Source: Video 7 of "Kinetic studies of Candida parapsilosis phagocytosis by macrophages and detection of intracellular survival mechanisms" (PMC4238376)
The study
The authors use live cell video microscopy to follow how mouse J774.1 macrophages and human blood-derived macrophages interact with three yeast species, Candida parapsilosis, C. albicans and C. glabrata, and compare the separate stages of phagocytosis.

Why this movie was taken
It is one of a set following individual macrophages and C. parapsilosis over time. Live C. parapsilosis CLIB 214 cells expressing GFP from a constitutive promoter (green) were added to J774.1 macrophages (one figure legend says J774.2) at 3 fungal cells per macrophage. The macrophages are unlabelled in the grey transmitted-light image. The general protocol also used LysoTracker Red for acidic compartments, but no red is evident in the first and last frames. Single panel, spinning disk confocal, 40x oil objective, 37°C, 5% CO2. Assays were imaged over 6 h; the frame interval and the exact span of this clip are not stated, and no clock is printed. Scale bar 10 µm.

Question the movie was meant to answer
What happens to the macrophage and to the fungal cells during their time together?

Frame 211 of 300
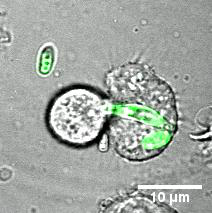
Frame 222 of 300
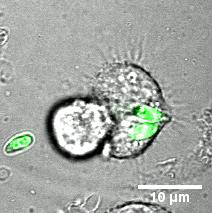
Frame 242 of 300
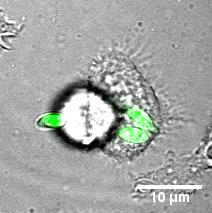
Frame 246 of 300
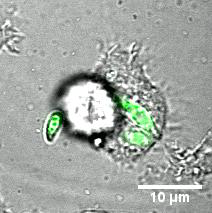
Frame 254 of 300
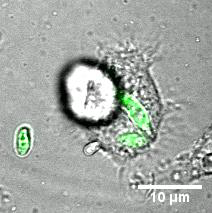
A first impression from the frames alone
The second fungal outgrowth may have grown through or into the bridge, making the obstruction active growth. Seen: at frame 211 the GFP signal reaches the neck, with a faint portion extending into it. From 265 GFP shows inside the tall half's outline, at 282-291 it is a separate patch there, and by 300 a further segment sits at an angle on that tip. Inference: a bud that started near the neck would lengthen across the former boundary and could hold the bridge open. The alternative is that the bud grew under the tall half after the furrow had already begun to reopen. The timing was hidden by the rounded cell, so cause and consequence are not separable here. A growing obstacle would be a different mechanism from a stiff passenger.

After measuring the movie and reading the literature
Fungus spans failed division; later bud probably incidental
In one dividing macrophage, a swallowed rod-shaped yeast that was already long enough to reach the closing waist lay across it, and its new bud is first resolved only after the two halves had visibly begun to rejoin, so the movie does not show that growth of the bud stopped the division.

The cause of this failed division cannot be tested here: there is one cell, no membrane label, and no killed or growth-arrested rod of the same length. What can be asked is whether the pixels require a growing bud in the bridge. They do not.

The macrophage swallows a rod-shaped C. parapsilosis cell, rounds up, furrows and becomes one cell again. From frames 208 to 218 the rod lies across the flattened half with its inner end at the neck. At frames 295-300 an angled segment about 4 µm long sits on that inner end. This is new growth.

Before division the rod was already 11.4-12.4 µm long. In the neck its visible reach is 9.7-11.4 µm, and green inside the tall half at frames 263-286 reaches 9.9-12.2 µm in the frames measured. The old rod is enough to explain all of it. Length beyond it is first resolved at frame 289 (13.9 µm). An extra lobe had already filled the neck at 224-232, and the lobes merged at 236-246 (by eye).

Several readings weaken this. The lengths are projections, so a tilted rod could hide a short bud. A lower threshold gives 12.5-12.7 µm at 279 and 286, at the top of the old range. The rounded half is displayed almost white, with 63-85% of its core saturated, and green on white disappears: green seen at 265 is gone at 267-271. First visibility is therefore not onset.

As a clock I used the fungus's first daughter: a spot at frames 38-40, 3 µm at 54, about 3.4-4.8 µm by 69-86. That puts the second bud's start near frames 250-265, after reopening. It is one bud that later slows, so an earlier start remains possible.

The simplest account is a long stiff passenger across the cleavage plane and an ordinary later bud. Failed division recurs in Video8, one of five other movies opened, but that movie has no green channel.

The source shows this cell in Figure 9F as aborted mitosis; the text read does not discuss the inner bud. Lewis and colleagues had already reported in J774.1 cells that C. albicans hyphae spanned both halves in every failed division, proposed a mechanical block, and found failure rare with UV-killed fungus. Non-growing chrysotile fibres also lie in bridges whose divisions regress. Neither study separates fungal growth from length; rods matched for length would.

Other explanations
1) Bud grew in the bridge and held it open (the reader's claim). For: a real new segment on that tip by 295-300. Against: no length beyond the old rod until about 289; estimated onset after reopening. Masking and foreshortening prevent exclusion. About 0.10.
2) Furrow failed for a reason unrelated to the fungus. For: one cell, no membrane label, no matched control here. Against: 0.9% of J774.1 divisions fail without fungus and 0.7% with UV-killed C. albicans (Lewis 2012), a different species. About 0.13.
3) Active inhibition by the fungus rather than an obstacle. For: untested here; Lewis leaves it open. Against: hyphae spanned both daughters in all their failures. About 0.07.
4) The segment is only the old rod unmasked or bent. Fits frames 263-286. Against for the end state: at 296-299 about 11.5 µm of rod plus a separate 4 µm angled segment are visible in largely unsaturated cytoplasm. Under 0.1; this concerns the segment's identity, so it is not part of the sum above.

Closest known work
Nearest: PMC3430961 (opened in full), Lewis 2012, J774.1 and C. albicans. Same: division starts and halves re-fuse, on average 44.6 min after cytokinesis starts; hyphae spanned both daughters in all failed cases; mechanical block proposed. 35.9% of 147 divisions fail with live fungus, 0.7% of 143 with UV-killed, none with efg1. Killed and efg1 cells do not form hyphae, so length and growth are not separated. Different: species, true hyphae, no bud timing.
PMC4238376 (source, opened): same cell, event reported, bud on the inner tip not described.
PMC4891019 (passages opened), chrysotile: non-growing fibres often in the bridge, about 20% of mitoses regress, so growth is not required there. Different: human non-macrophage cells, 4-16 h, mislocalised cytokinetic proteins.
PMC5355243, PMC4910772 (abstract openings only): asbestos causes cytokinesis failure, nanotubes induce binucleated cells. Schafer 2014, cited by the source, not opened.
Left as new: only the measurement, in one cell, that the rod was long enough before mitosis and that the later bud is resolved after reopening.

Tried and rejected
Green in the neck at 211 as evidence of growth: rejected, within pre-mitotic length. Green in the tall half at 265-286 as a new bud: not needed, for the same reason plus saturation, though a short foreshortened bud is not excluded. Automatic tracking of the tall half by its saturated core: unreliable, caught fragments at 207, 211, 219 and failed after about 287. Drops in reach at 222 and 271 read as focus or masking, not shortening. Duplicate or spliced frames: none. Video8 as a replicate of bud timing: not possible, no green channel, fungus cannot be placed relative to its furrow. Not run: neck-width trace; no calls left.

